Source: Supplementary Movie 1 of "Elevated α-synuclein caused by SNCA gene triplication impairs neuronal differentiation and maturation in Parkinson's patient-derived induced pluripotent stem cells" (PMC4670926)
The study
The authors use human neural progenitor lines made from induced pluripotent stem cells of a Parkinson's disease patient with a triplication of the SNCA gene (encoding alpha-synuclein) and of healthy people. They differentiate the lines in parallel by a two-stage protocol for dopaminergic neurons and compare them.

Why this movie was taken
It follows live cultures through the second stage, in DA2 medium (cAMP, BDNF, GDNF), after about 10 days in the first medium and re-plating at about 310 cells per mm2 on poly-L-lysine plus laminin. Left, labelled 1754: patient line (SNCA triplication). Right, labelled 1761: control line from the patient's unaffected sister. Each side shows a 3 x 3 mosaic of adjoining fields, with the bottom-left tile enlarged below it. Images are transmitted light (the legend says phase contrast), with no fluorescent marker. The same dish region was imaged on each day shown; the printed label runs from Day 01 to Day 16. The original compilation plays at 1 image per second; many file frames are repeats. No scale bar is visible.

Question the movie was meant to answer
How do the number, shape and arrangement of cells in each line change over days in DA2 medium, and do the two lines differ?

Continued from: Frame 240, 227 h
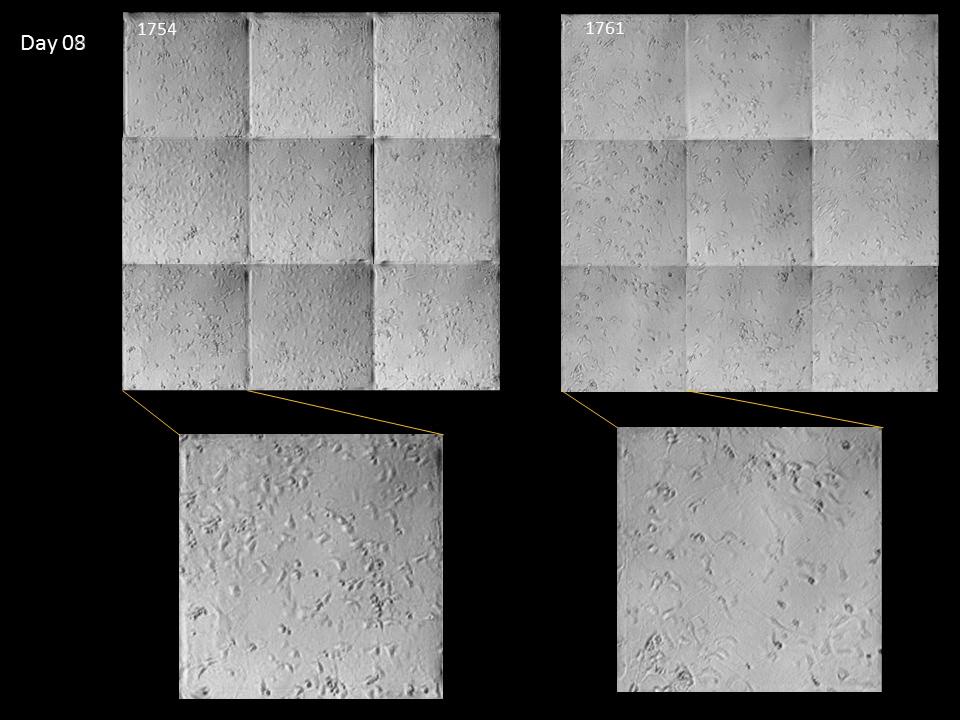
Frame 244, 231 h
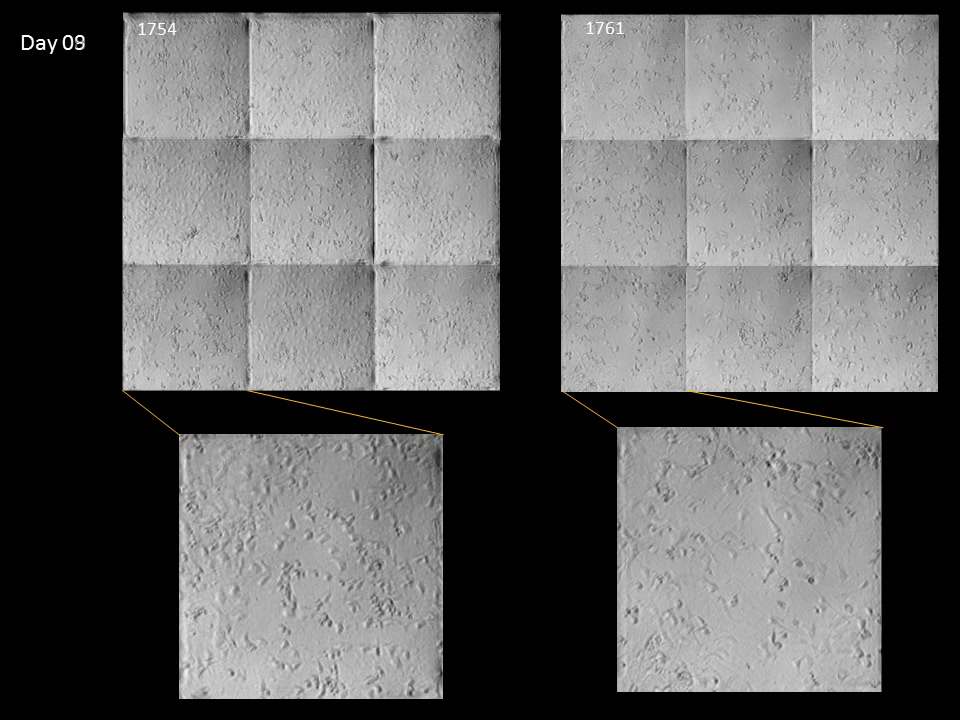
Between Day 08 and Day 09, cells of both lines appear to be drawing into short chains again. In the patient line's enlarged field, a new column of closely apposed bodies strengthens near the centre as Day 09 blends in, where Day 08 had only a few separate cells. Control cells form branched, touching rows in the upper part of their field and a short string near its centre, while the cluster in the lower corner loses its tight outline.

Cells probably crawled along laminin or along each other's processes and then held on through adhesion molecules. Division could also add bodies to a chain, but daily images cannot show it. The patient line's dense patch still appears, though Day 08 residue may contribute, so its stability is unproven. Both dates remain overprinted, which inflates crowding in both lines and hides any gain since Day 08, but the patient line remains the denser one under the same overlap. Chaining in both lines argues against an arrangement peculiar to SNCA triplication; the density gap that opened by Day 08 is the clearer difference.

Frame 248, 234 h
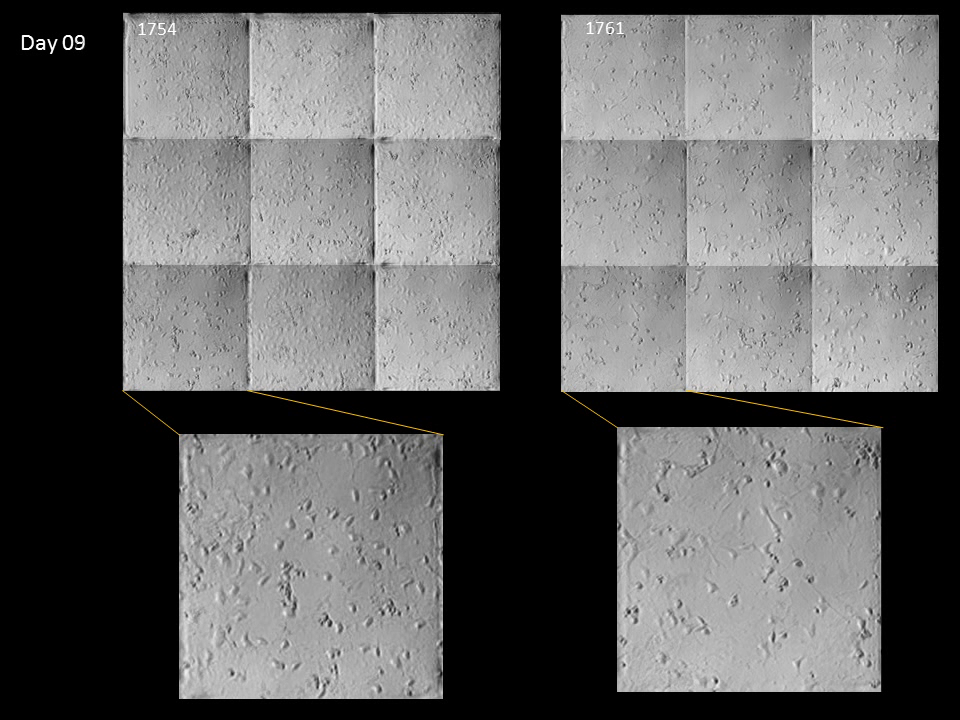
Cells of both lines have traded Day 08 groupings for new ones by Day 09, which is now almost free of overlap. In the control line's enlarged field, the lower-corner cluster is gone, not merely loosened as I wrote at 231 h, while the upper branched row and central string of touching cells remain sharp, with fine processes crossing bare substrate. Cells probably crawled out of the cluster on laminin, but detachment or death could also have emptied it.

Patient cells keep the central column and a small knot to its side, confirming these as Day 09 contacts. The dense patch has thinned, so Day 08 residue did exaggerate it. Most other bodies there are separate and compact or teardrop-shaped, with a few thin processes between them; neurites lying too flat to give much contrast may be missed. The patient line stays the denser across the whole mosaic, not only in this field, so the gap opened by Day 08 has lasted another day and local density does not explain it. Division still fits best, but one line per genotype cannot tie it to SNCA dosage.

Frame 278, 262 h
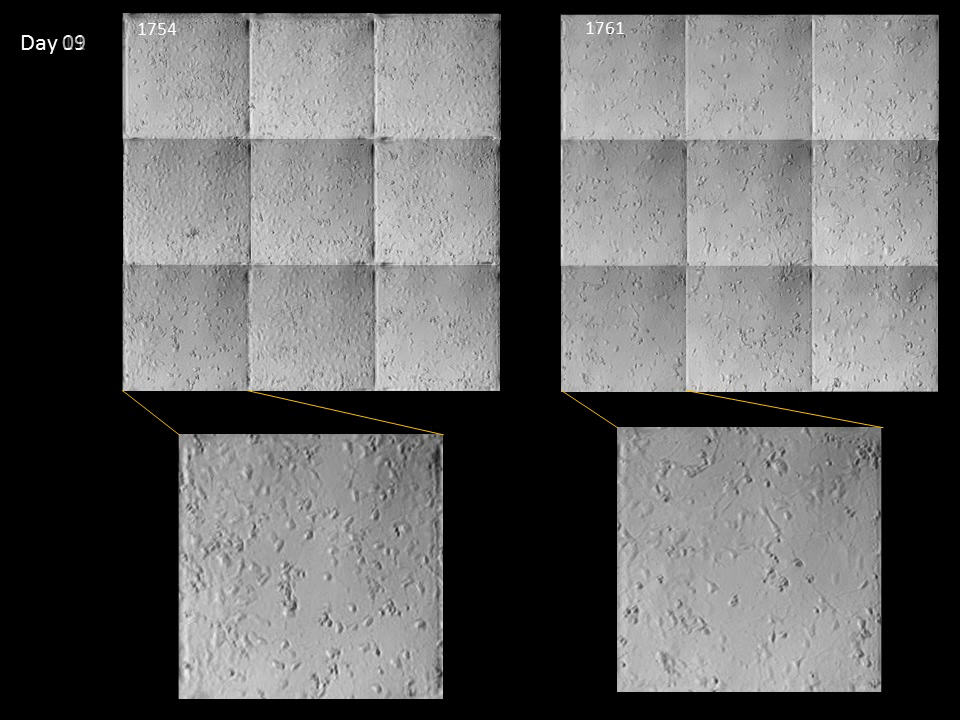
The held Day 09 image shows no cell behaviour between its repeats, but without Day 08 residue it confirms that patient cells form the central column, the small knot and the looser patch beside them. These contacts therefore belong to Day 09, as do the thin processes between some separate bodies. Control cells likewise keep the upper branched row and central string. It also confirms the density difference: patient bodies outnumber control bodies by about one and a half to one, and little of the patient substrate lies far from a cell.

At the end, a later day starts to blend in. Faint elongated, spread-looking forms appear among the patient line's compact bodies, especially around the looser patch and across the more open side of the field. Cells probably moved along laminin, spread or grew neurites there; division could also contribute. In the control line, faint new forms are fewer and include a small group low in the field. The overprint inflates crowding and fades the Day 09 cells, so further growth or loss since Day 09 cannot be judged yet, and neither can an SNCA effect.

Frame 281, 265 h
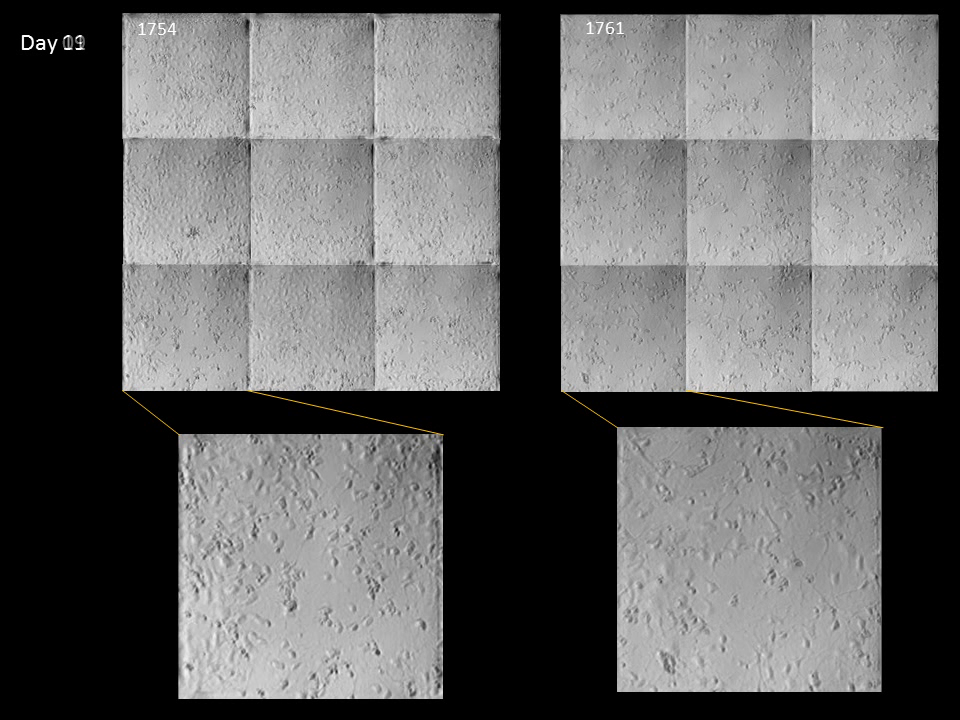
Between Day 09 and Day 11, cells of both lines are again exchanging one set of contacts for another. In the patient line's enlarged field, the central column fades as the Day 11 image gains strength, while a new tight cluster emerges to its side and more bodies appear among the groups in the upper part. The column was therefore probably temporary, its cells having crawled away on laminin or been lost, while adhesion holds the new cluster. The lower middle stays fairly open. In the control line, the faint low group sharpens into a compact knot, while the upper branched row and central string weaken.

Patient cells remain denser across the mosaic, as they have been since Day 08, and the control line under the same overprint does not approach them. Persistent cycling progenitors are the likely source. Better survival could add to the gap but cannot by itself carry the patient line above its own starting number, and uneven plating does not fit the similar early densities. How much was added since Day 09 cannot be read through the overlap, and an SNCA effect is not established.

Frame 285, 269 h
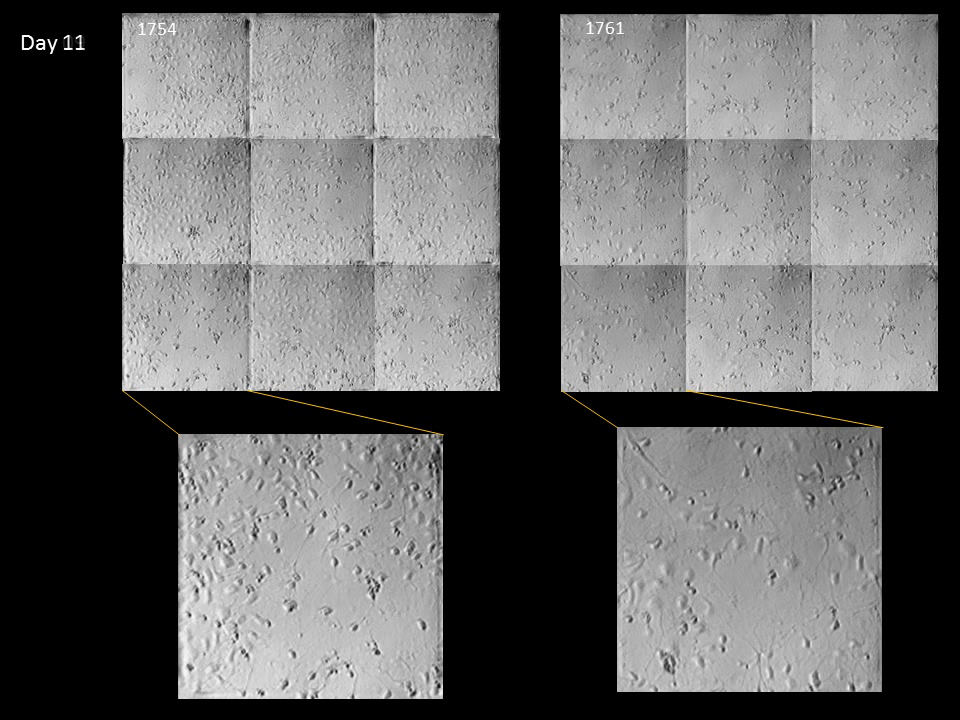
By Day 11, cells of both lines have broken up their Day 09 chains but kept or extended long, fine processes, now visible with the Day 09 residue almost gone. In the patient line's enlarged field, the central column is reduced to a few bodies, supporting its temporary nature, while the compact cluster beside it sharpens. Teardrop-shaped cells there send thin processes across open substrate, so patient cells still make long neurite-like extensions. Microtubule-supported shafts pulled by growth cones could produce them, though a moving cell's leading or trailing process can look similar.

Control cells have lost the upper branched row and most of the central string; the low knot remains, compact bodies gather in an upper corner, and fine processes cross much of the lower field.

The patient line now carries roughly 1.6 to 1.7 times the bodies it had on Day 01, while the control line stays near its starting number. An attached population cannot rise above its start by surviving better, so division, with possible movement into the imaged region, must supply the extra cells. Survival can still shift the balance, and in the control line division may be rare or offset by loss. The cause cannot be assigned to SNCA.

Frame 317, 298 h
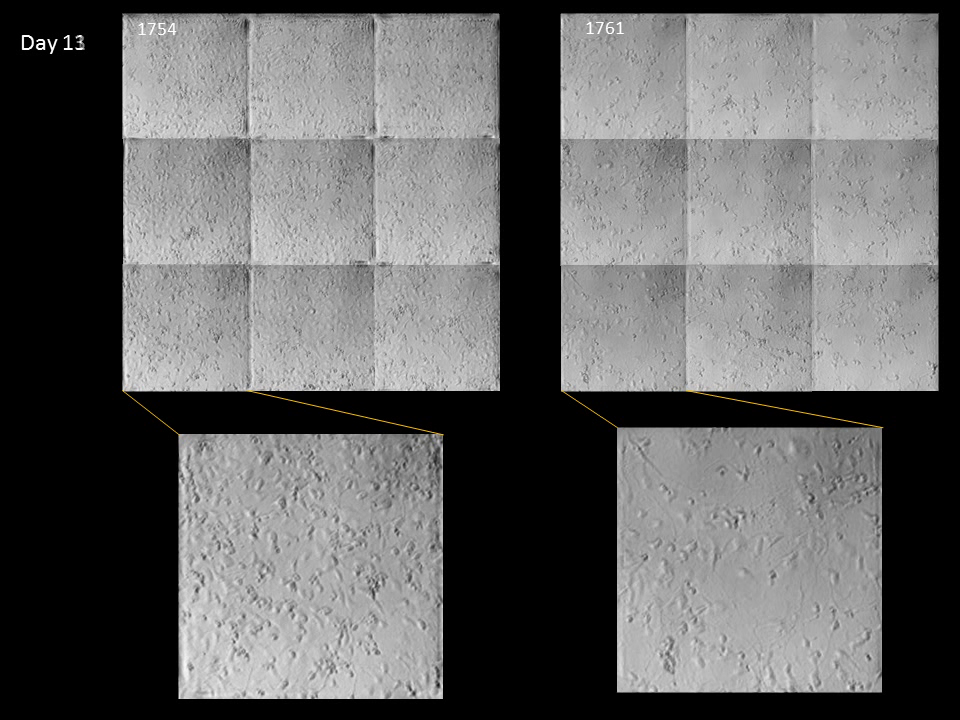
Between Day 11 and Day 13, patient cells have moved into or multiplied across substrate that was still open in their enlarged field. Its bare lower middle now holds many elongated bodies and several small clumps. Although Day 13 is still blending over Day 11, the earlier image had few cells there, so most of this filling belongs to Day 13. Cells crawling along laminin from denser ground, either the upper part of this field or adjoining tiles, could do this; division within the field could add to it. The two can be separated only by whether other areas empty once the overlap clears.

Control cells add far fewer bodies under the same overprint: a short touching row in the upper part and a fuller corner group, while faint low, spread forms begin to show near the centre among fine processes. This is consistent with more cells having left the cycle, but slower growth or loss balancing division would look similar.

The overlap makes both lines look more crowded, so a widening of the density gap cannot be read here, and one patient line cannot tie the gap to SNCA dosage. The held Day 11 image adds nothing.

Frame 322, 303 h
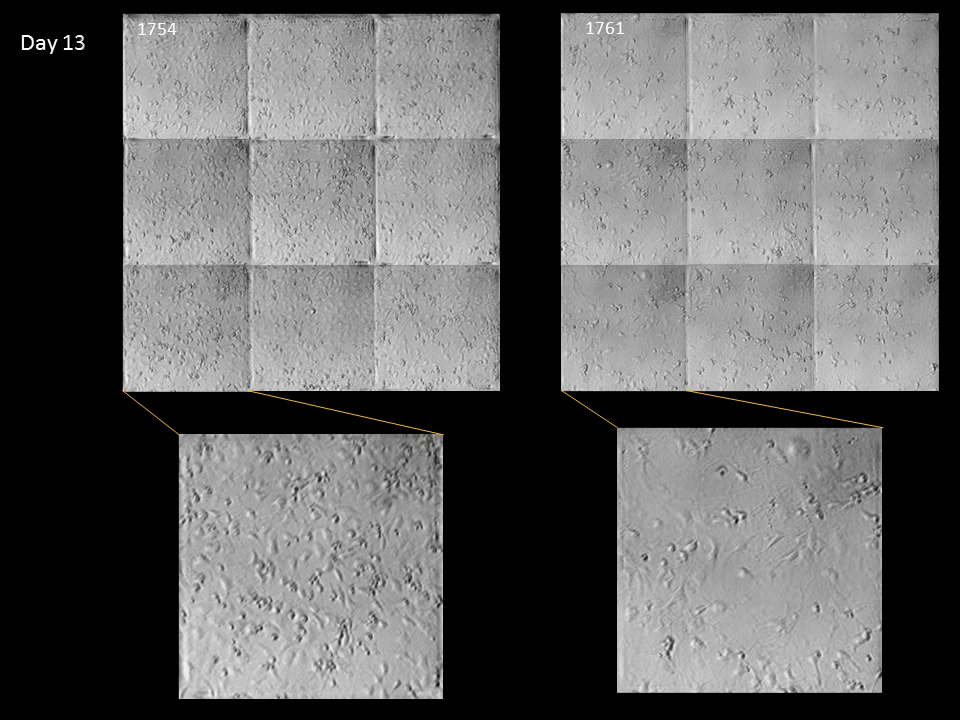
By Day 13, the patient cells have filled the formerly open lower middle of their enlarged field without vacating its upper part. With the Day 11 residue almost gone, compact, short and elongated bodies remain throughout, many in small knots with substrate visible between them. Across the whole mosaic, however, the patient line has gained little or nothing since Day 11, and the tiles above the enlarged one now hold fewer cells than before. Cells therefore probably moved in from adjoining areas by crawling on laminin; division need not have supplied them, although births balanced by losses would also leave the total unchanged. Slightly softer contrast on this day may hide a small gain. The patient line still clearly outnumbers the control line.

Control cells show low, spread, elongated forms lying side by side near the centre. They may be migrating cells, bundled neurites or flatter non-neuronal cells. The low knot persists, and the corner group resolves into a touching chain. Adhesion probably maintains both, but nothing here links the difference to SNCA dosage.

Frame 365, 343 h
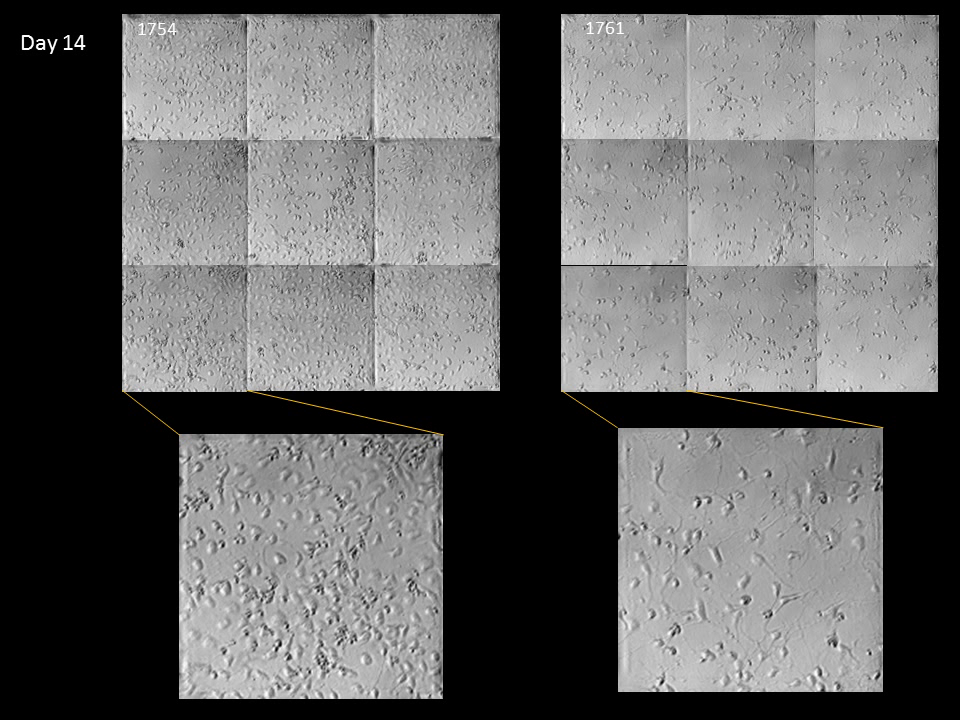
Between Day 13 and Day 14, the patient cells have changed shape and regrouped while their density stays high and edges up. In their enlarged field, many short or elongated bodies have given way to plumper, rounded ones, and tight knots of small bodies are prominent through the lower middle, with a few thin processes between. Adhesion probably compacts the knots, and local division could enlarge them; their small, dark units could also be dying cells. The whole patient mosaic shows roughly a tenth to a quarter more bodies than on Day 13, while the control line barely changes. Sharper contrast may exaggerate both the rounding and the gain, so the rise suggests modest growth but does not prove it.

Control cells have largely dispersed the corner chain and reduced the low knot, so adhesion did not hold these as firmly as I suggested at 303 h. Star-shaped and bipolar cells now send long, fine processes across open substrate, consistent with neurite outgrowth, though some may be non-neuronal. The central side-by-side forms are much less distinct, leaving fine processes there, which favours mobile cells or neurites over a stable sheet. The density contrast holds in every tile, but its cause remains unproven.

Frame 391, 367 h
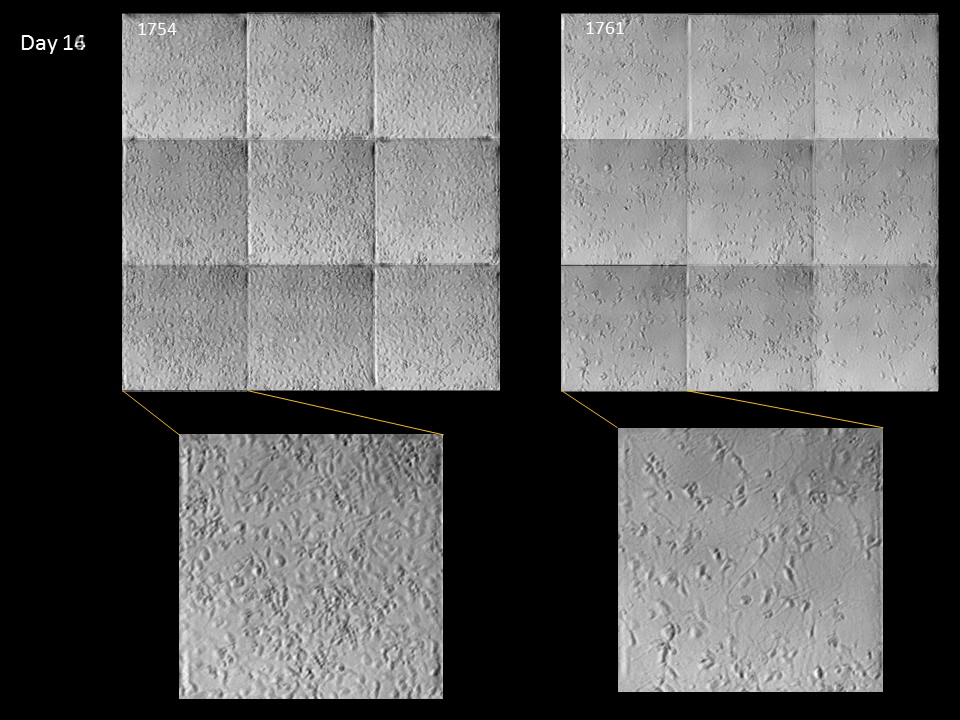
Between Day 14 and Day 16, control cells are regrouping from scattered single bodies into small touching groups joined by long, fine processes, as the Day 16 image gains strength over Day 14. In the enlarged field, the Day 14 star-shaped cell has all but vanished, while a clump near the upper corner and a short row beside it emerge. A column of bodies also comes through low in the field, close to where the low knot lay, so that site may have stayed occupied. Cells probably crawled along laminin or neighbours' processes and then held on by adhesion. The star-shaped cell may have moved, changed shape or been lost, so its form was not a lasting one.

Patient cells still cover much more of their substrate. Many Day 14 plump bodies fade as short, elongated forms come through between the knots, but other plump, rounded bodies sharpen with Day 16, so individual cells have moved or changed shape while rounding persists in the culture. Continued division could be adding cells, but both days are overprinted, so the apparent crowding cannot show growth since Day 14 or an SNCA effect. The held Day 14 image before this adds nothing.

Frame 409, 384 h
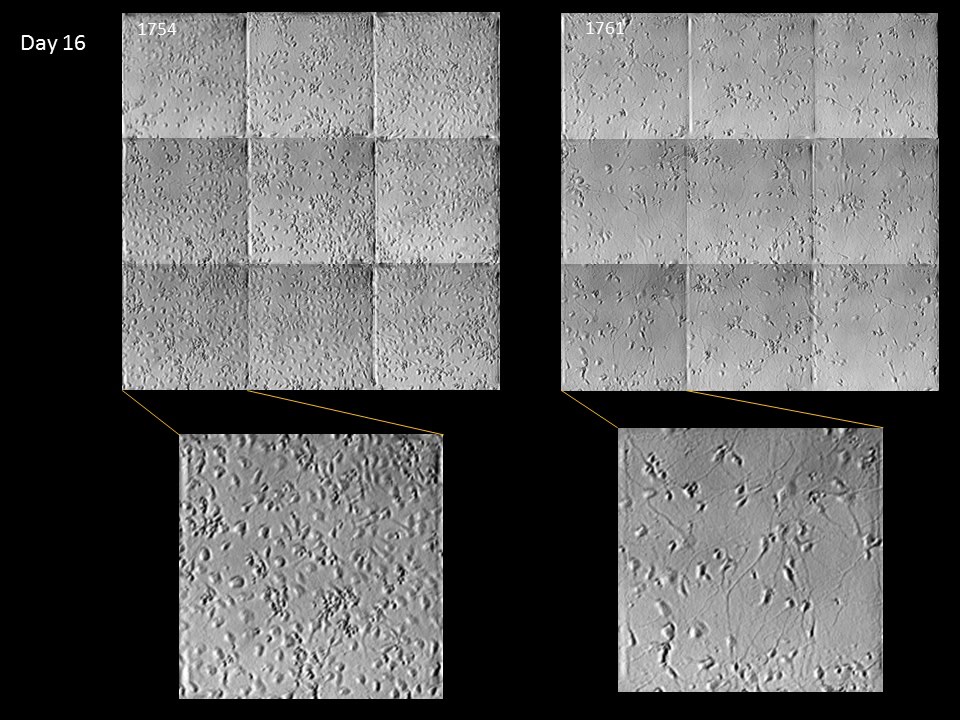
By Day 16, control cells form a sparse, process-linked culture. With the Day 14 residue gone, small groups and single bodies are joined across open substrate by long, fine, sometimes branching processes in the enlarged field and several other tiles. Growth cones on laminin probably built these, with microtubules supporting the shafts, which fits neuronal maturation; synapses and dopaminergic identity remain unproven.

Patient cells remain denser in every tile, but with substrate between them, so the overlap exaggerated their crowding. Many are plump and rounded, among tight knots of small bodies. Only a few, mostly short processes show, although crowding could hide thin ones.

The patient line now holds about twice its Day 01 number of bodies, while the control line is near where it began. Better survival alone cannot double an attached population, so continued progenitor division, with less visible neurite outgrowth, probably explains the patient culture. Extra SNCA is not an obvious cause of that division: in other work SNCA-triplication progenitors had fewer cells in S phase than controls (PMC4229205). One line per genotype cannot settle it. The held Day 16 image adds nothing further.

